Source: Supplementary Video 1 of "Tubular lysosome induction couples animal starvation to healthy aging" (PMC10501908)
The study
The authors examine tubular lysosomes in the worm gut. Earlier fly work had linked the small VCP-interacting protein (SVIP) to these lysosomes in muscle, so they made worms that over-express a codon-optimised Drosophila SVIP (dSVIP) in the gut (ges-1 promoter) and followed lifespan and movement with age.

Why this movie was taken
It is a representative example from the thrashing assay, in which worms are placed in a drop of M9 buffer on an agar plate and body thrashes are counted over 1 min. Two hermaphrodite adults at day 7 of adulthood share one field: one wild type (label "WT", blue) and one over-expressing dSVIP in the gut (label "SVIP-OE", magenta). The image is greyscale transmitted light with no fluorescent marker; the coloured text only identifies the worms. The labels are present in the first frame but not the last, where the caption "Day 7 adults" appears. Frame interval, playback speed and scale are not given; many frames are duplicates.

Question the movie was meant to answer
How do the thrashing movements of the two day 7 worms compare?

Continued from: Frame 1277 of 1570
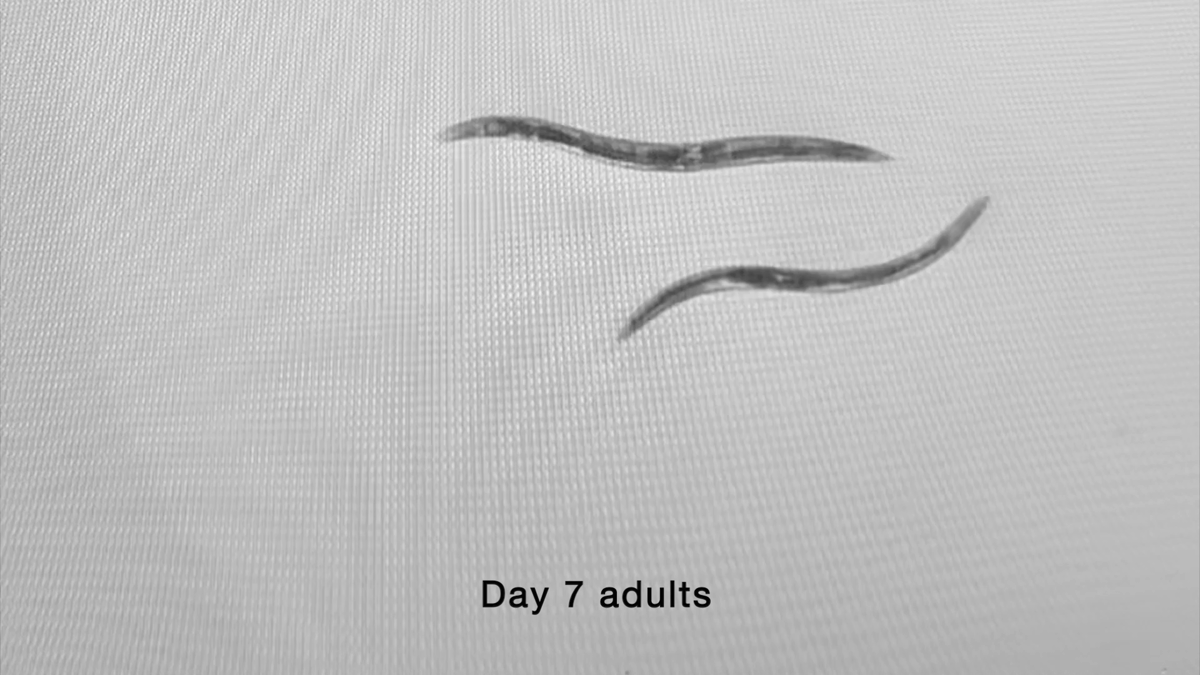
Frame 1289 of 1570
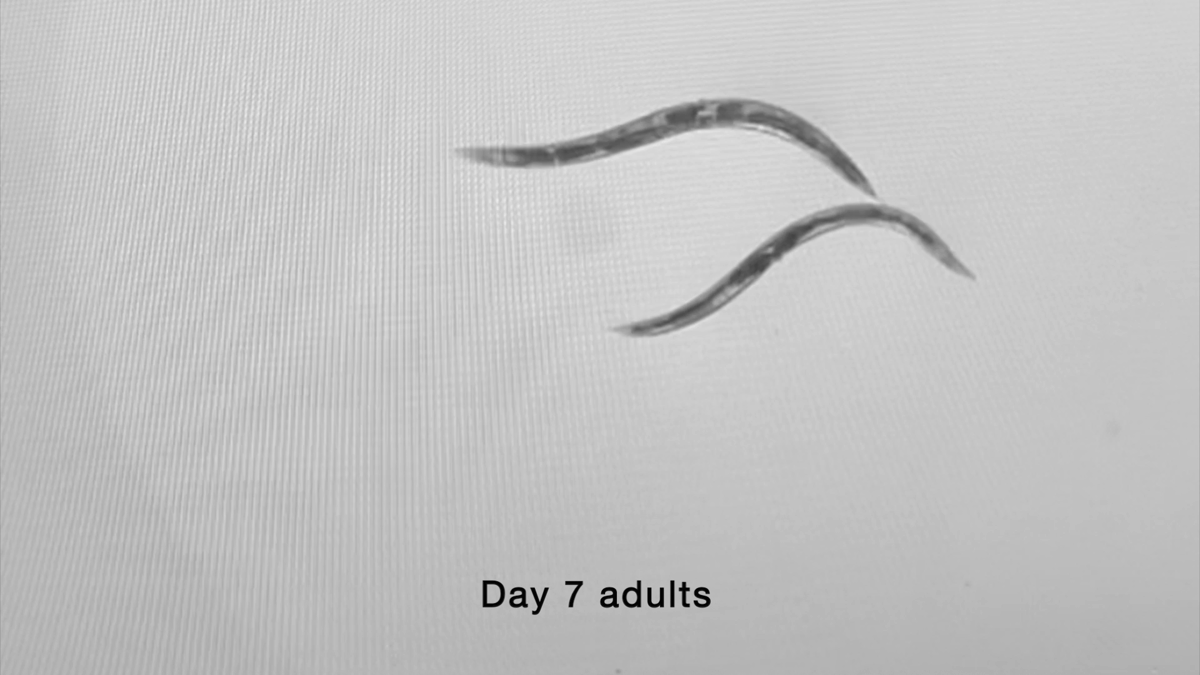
The wild type has started to swim backward. Its shallow bends now begin at the tail, the end nearer SVIP-OE, and move toward the head: the trough slides headward while an arch grows behind it, until the mid-body is bent to the opposite side, roughly half a cycle. Its motor circuit can thus still switch from the forward to the backward program at day 7, and the reversal follows its run of weak strokes.

The SVIP-OE worm keeps swimming forward. Its trough slides toward the tail while a new opposite bend appears at the head and moves inward, leaving a reversed S after slightly more than half a cycle.

The small steps between postures make both wave directions reliable. The wild type's tail lies close to SVIP-OE's head half as the reversal develops, so touch or water movement could contribute, though worms also reverse spontaneously. Its returning depth suggests that the shallow strokes were a lull, not lost muscle force. The rhythm gap is small over this half-stroke, which is too short to judge rate.

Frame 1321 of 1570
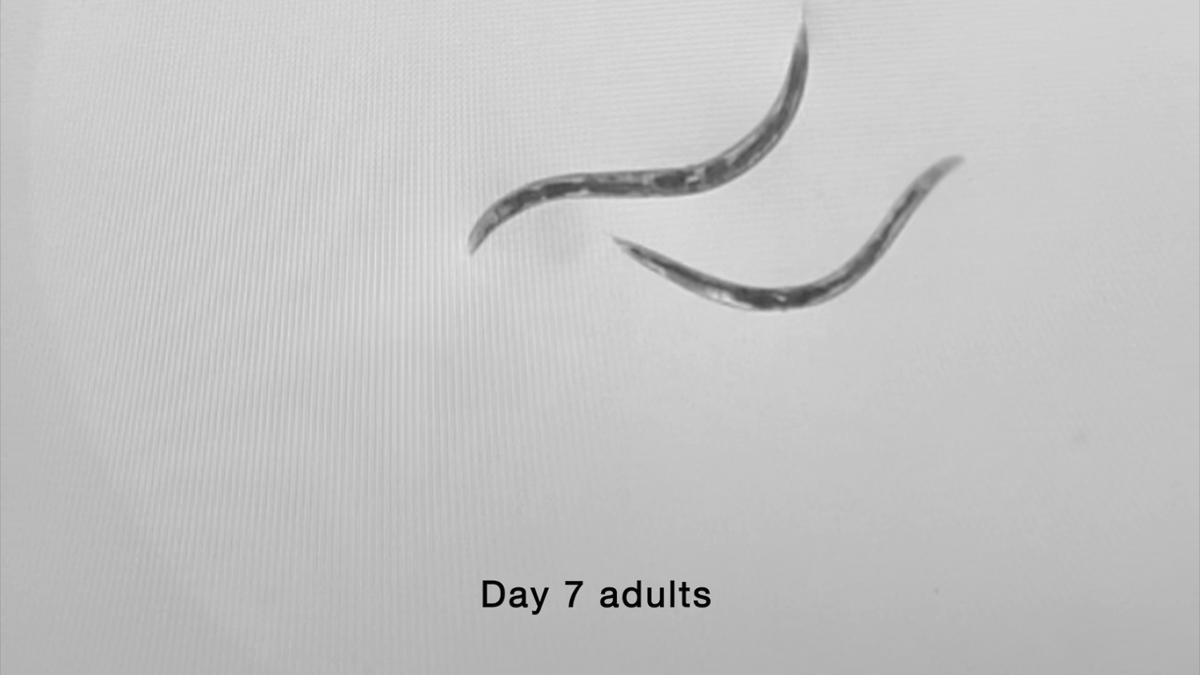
The two worms differ clearly in rhythm again. The SVIP-OE circuit hands excitation between dorsal and ventral muscle about three times as often: its S reverses, becomes a U, returns close to its starting shape, then repeats the reversal and U, about one and a half cycles. The wild type completes only about half a cycle, still swimming backward. Its arch deepens and slides from the tail half past the pale mid-body gap in its gut (probably the vulval region) toward the head, while an opposite bend slowly grows behind it from the tail.

The deep arch shows that the wild type's muscle still shortens strongly, so slower rhythm generation, neuromuscular switching or muscle relaxation is likelier than weakness. Its smooth progression makes missed cycles unlikely. Part of the gap may come from the backward program itself, which uses different motor neurons and need not run at the forward rate.

SVIP-OE's bends keep travelling from head to tail throughout, so the comparison here is between a forward and a backward swimmer.

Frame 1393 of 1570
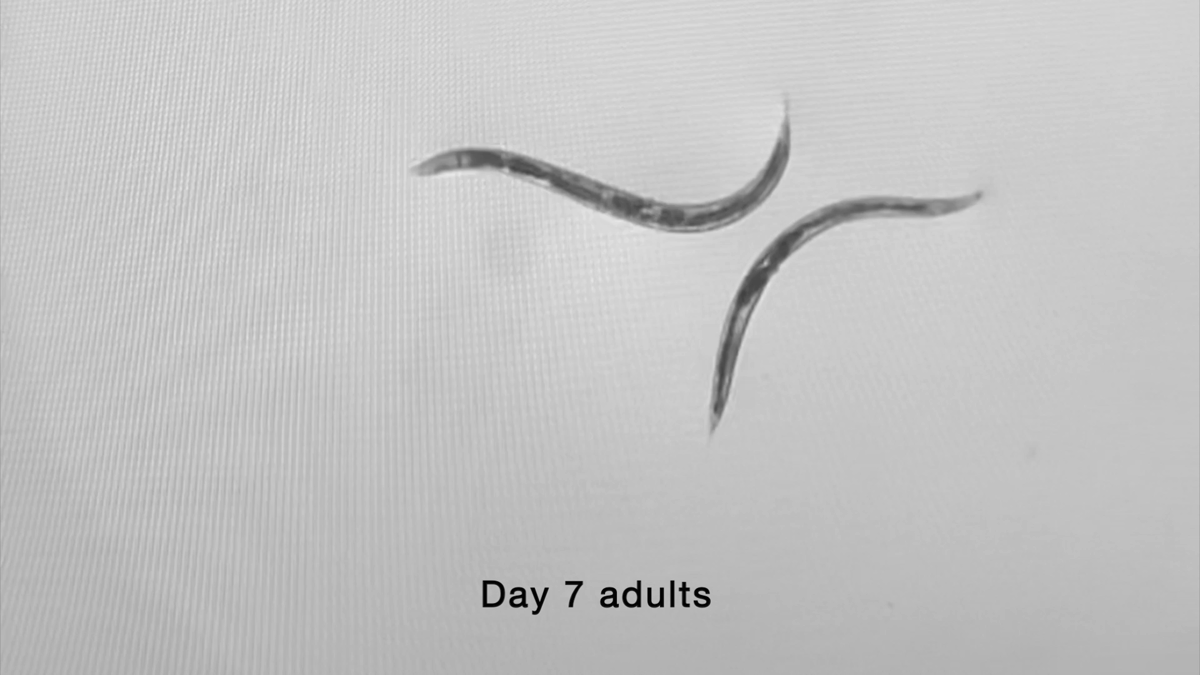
The wild type returns to forward swimming through a long hold at full contraction. Its trough spreads until one side's muscle has shortened along almost the whole body, forming a deep C that changes little for about 30 frames. The vulval bulge lies on the inner side of this bend, judging from the gut pattern, so the shortened muscle is probably ventral. Then the head end, farther from the neighbour, unbends and swings the opposite way, and the reversal runs back along the body, restoring roughly the starting S after slightly less than one cycle. Sustained excitation of one side, delayed inhibition or slow muscle relaxation could produce the hold; the deep curl argues against weak muscle.

Over the same interval the SVIP-OE worm completes about three and a half cycles of 20 to 21 frames, S shapes alternating with their mirror images.

Brief bent pauses also interrupt swimming in normal worms (PMC7478975), so this hold may be a behavioural pose or a change of direction and need not be an ageing defect. The pair touch during the hold, but the C was already forming, so contact does not readily explain its onset.

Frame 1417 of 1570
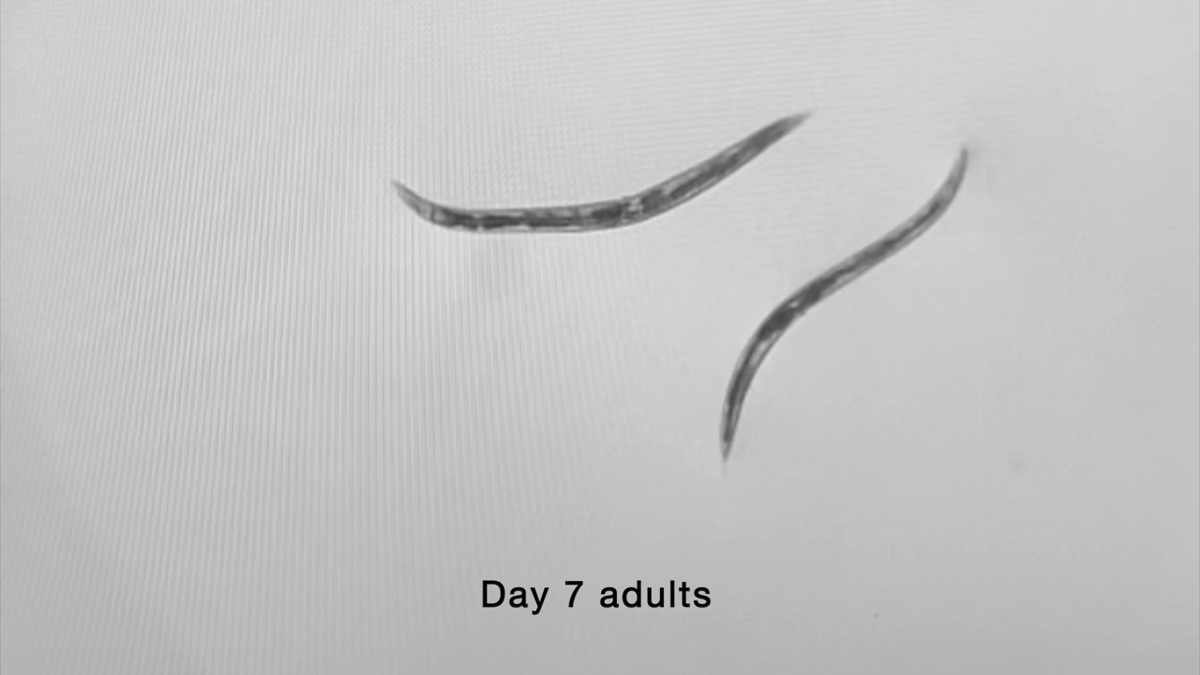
The wild type's slower circuit is now sending bends cleanly from its head, the end farther from its neighbour. An arch begins there, expands until muscle on that side is shortened along most of the body, and pushes the old trough out at the tail. The head then bends the opposite way and this new trough reaches the mid-body, about half a cycle or slightly more. The order of the bends shows that it has resumed forward swimming after its backward bout.

The SVIP-OE worm completes just over one full cycle, its bends travelling from head to tail, so the rhythm gap is about twofold here.

The wild type's arch lasts longer than its opening. In freely crawling worms the head also bends more slowly than it straightens, as expected if stretch feedback switches the active muscle at a threshold (PMC8560089). A slow approach to that threshold could lengthen the wild type's cycle without slowing the wave itself. The worms nearly touch during the arch, so contact may contribute.

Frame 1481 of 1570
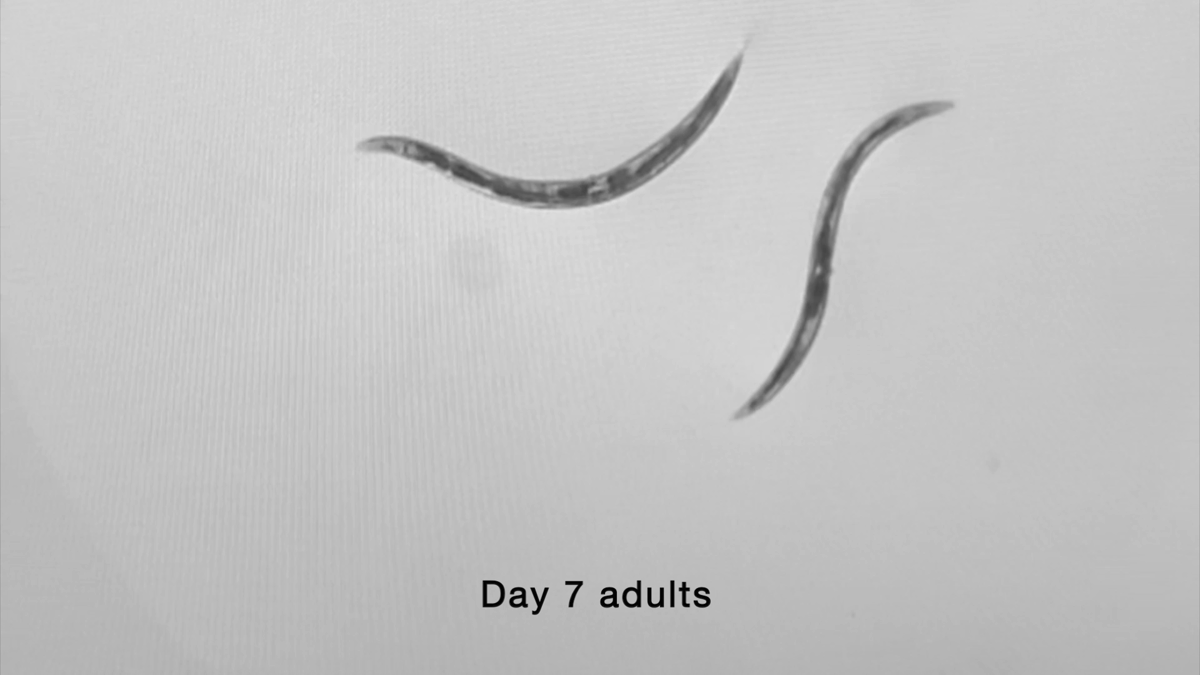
The wild type's circuit is now running smooth, complete strokes, yet still more slowly than its neighbour's. Its trough deepens, the head reverses first, and the resulting arch moves through the mid-body toward the finely tapered tail while a new trough follows. The body returns to a U and the head reverses again, about one and a half cycles in all.

The SVIP-OE worm's head changes bending side about five times, two and a half cycles. Its rhythm is slowing slightly, from about 21 to about 24 frames per cycle, while the wild type takes about 45.

A gap of nearly twofold therefore persists without a long hold or visible contact in the wild type, so neither fully explains its slowness. In both worms a bend crosses the middle two-fifths of the body in about the same time, roughly six frames, so conduction of the bend along the body is not what limits the wild type. A lower-frequency rhythm, probably set by the head circuit or stretch feedback, fits better, though slow muscle relaxation could contribute.

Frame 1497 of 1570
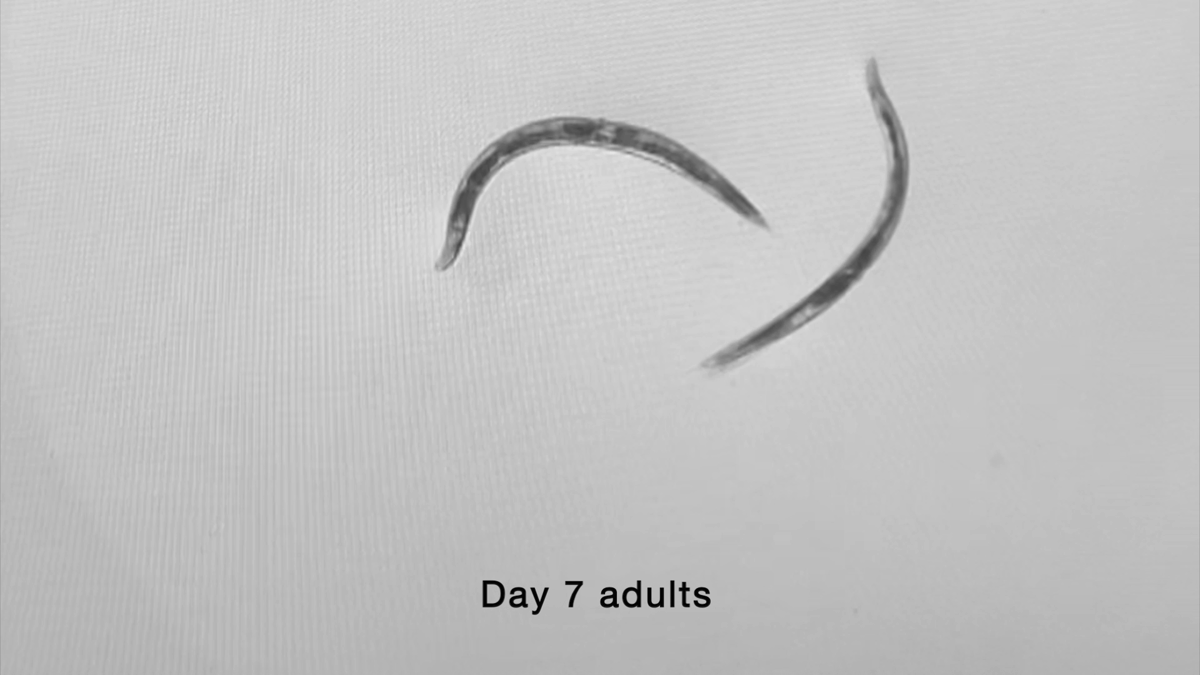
Both worms pass bends backward from their heads, as expected when dorsal and ventral muscle are excited in a travelling sequence during forward swimming. In the wild type, a small arch at the head grows into the mid-body and pushes the old trough toward the tail. The finely tapered tail swings over last, leaving a single deep arch after slightly less than half a cycle. The SVIP-OE worm enlarges its head bend into a hook, reverses the tip, then spreads the opposite bend along most of its body, roughly two-thirds of a cycle.

The small steps between postures make missed strokes unlikely. SVIP-OE is still faster, but by less than twofold, because its own cycle has lengthened to about 27 frames. The wild type's unbroken, deep half-stroke again fits a slower rhythm better than weak muscle or failed propagation along the body.

The vulval bulge lies on the outer side of the wild type's arch, so this is probably a dorsal contraction.

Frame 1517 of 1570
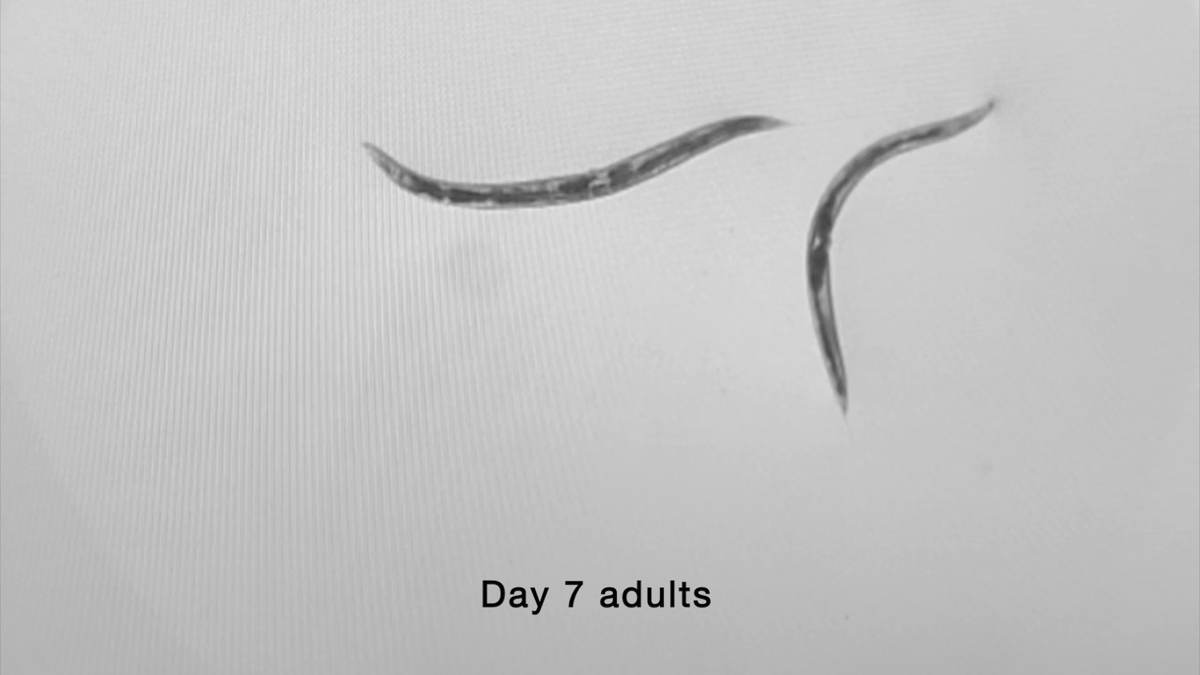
The wild type's bend dwells near its peak, and once the head switches, the new bend travels about as fast as its neighbour's. Its deep dorsal arch changes little at first, roughly the first quarter of the interval. Then the head flicks the opposite way, the new trough sweeps through the mid-body, and the finely tapered tail releases last, just under half a cycle in all.

The SVIP-OE worm starts from a similar single curve, but its head is already reversing during that dwell. The new bend runs down its body into an opposite C, and the head tip begins turning again, about two-thirds of a cycle.

The dwell is brief and the SVIP-OE worm also moves a little more slowly than before, so this is not a true pause. Worm heads normally bend more slowly than they straighten (PMC8560089), and a longer wait at peak bend is one way to lower frequency without slowing the wave. The quick opening argues against slow muscle relaxation and favours later switching by head circuits or stretch feedback, though this remains a guess.

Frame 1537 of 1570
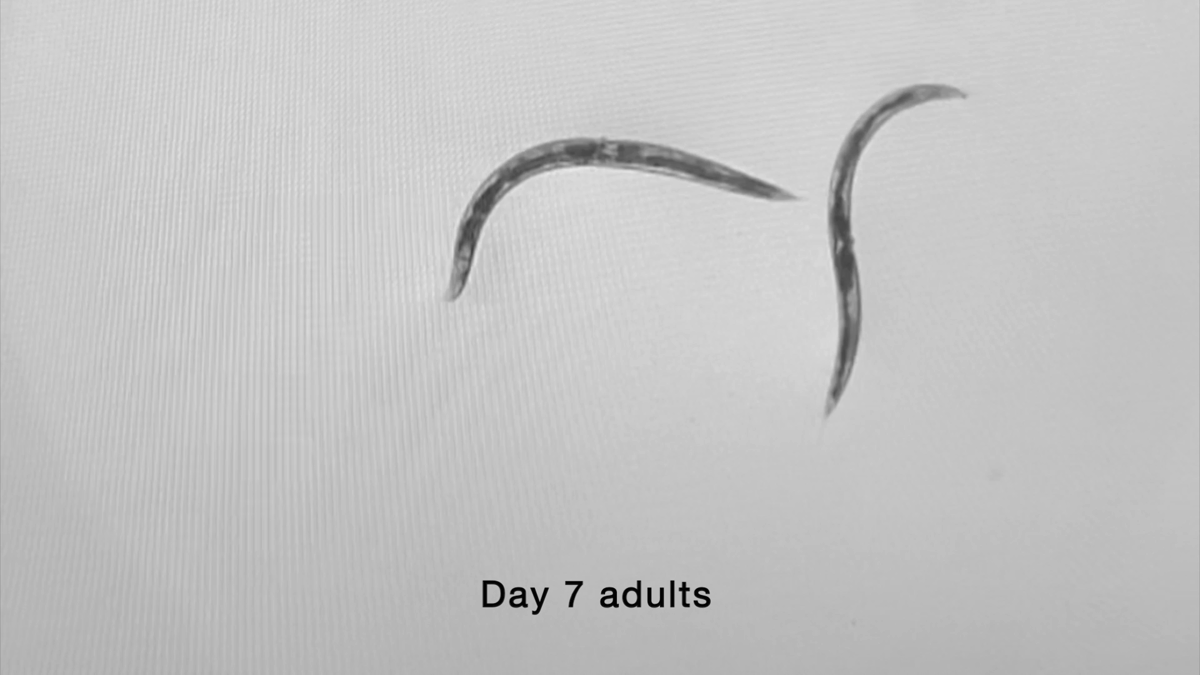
The SVIP-OE circuit completes about three-quarters of a cycle, while the wild type manages about half. SVIP-OE's head swings over, the new bend deepens in the mid-body, and the head then reverses again, leaving an S with the older bend still in its tail half.

In the wild type, the old arch first clears the tail, then the head flexes the opposite way and the bend grows smoothly into a deep arch. A small bump on its outer side beside the pale gap is probably the vulva, which would make this a dorsal contraction.

The wild type's head starts late but, once it turns, the bend reaches the mid-body about as quickly as in SVIP-OE. With no long hold this time, the lag still fits slower alternation in head circuits or stretch feedback better than weak muscle. The dSVIP animal thus stays the faster of the two to the end, although its lead is now smaller than when its own cycles took only 20 frames.

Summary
Swimming requires motor neurons to excite dorsal and ventral body-wall muscle alternately, with a delay along the body, so each contraction becomes a travelling bend. After the held title image, both day 7 worms swam to the end, about frame 1540. They only touched and never crossed, and each gut kept its own pattern, so the labels can be followed throughout: the slimmer, faster worm is SVIP-OE and the thicker, slower one is wild type. SVIP-OE made about 50 stroke cycles and the wild type about 23 to 25. SVIP-OE cycles took about 20 to 27 frames when it stroked regularly; wild-type cycles took about 37 to 45 at their steadiest. The gap was widest over frames 577–769, when the wild type held one bend for about 110 frames, and over 1165–1393. It vanished over frames 193–385 and 1065–1165, when SVIP-OE curled into deep turns. The wild type swam backward around frames 700–845 and 1277–1321. Both kept deep bends, so neither had lost muscle force. Real time was not given, and gut lysosomes were not visible.

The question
The movie answers this for these two animals. The SVIP-OE worm thrashes about twice as often as the wild type, both overall and in steady forward swimming late in the movie (about 1.8-fold over frames 1393–1537). The companion day 10 movie shows the same direction more strongly: its labelled SVIP-OE worm makes about 14 cycles, while the wild type makes only about two to four and holds one bend for most of the recording. Two pairs of animals cannot show that dSVIP causes faster thrashing; the one-minute counts across many worms are needed. Other work from these authors reports that gut dSVIP improves healthspan (PMC11568451).

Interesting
1. The wild type is slower mainly because its head switches sides less often and sometimes holds a bend (frames 577–690 and 1339–1378). Once started, its bend crosses the mid-body in about the same time as SVIP-OE's, roughly six frames. Rhythm generation may thus decline before wave conduction or muscle force. I am fairly confident of the pattern, but not of the cause: brief bent pauses also occur in normal swimming worms (PMC7478975), and contact may have prolonged the first hold. High-speed curvature tracking with calcium imaging of motor neurons and muscle would test it.

2. The wild type looks thicker and longer late in the movie, but the two worms measure the same length at frame 1 and then diverge by about 9%, with projected area differing by about 30%. Real growth on this timescale is implausible, so depth, tilt or focus probably contributes. A slimmer body from lower food intake remains a guess. Measuring size, feeding and thrashing in the same genotyped animals would separate these.

3. Stroke counts also depend on behaviour. SVIP-OE loses strokes to curled turns (frames 205–255 and 1081–1150, the second after a tail-first stroke), and the wild type to pauses and backward swimming. I am fairly sure of these events, though contacts may trigger some. Isolated worms filmed at high speed could show whether intestinal dSVIP raises stroke frequency, reduces pausing or both.

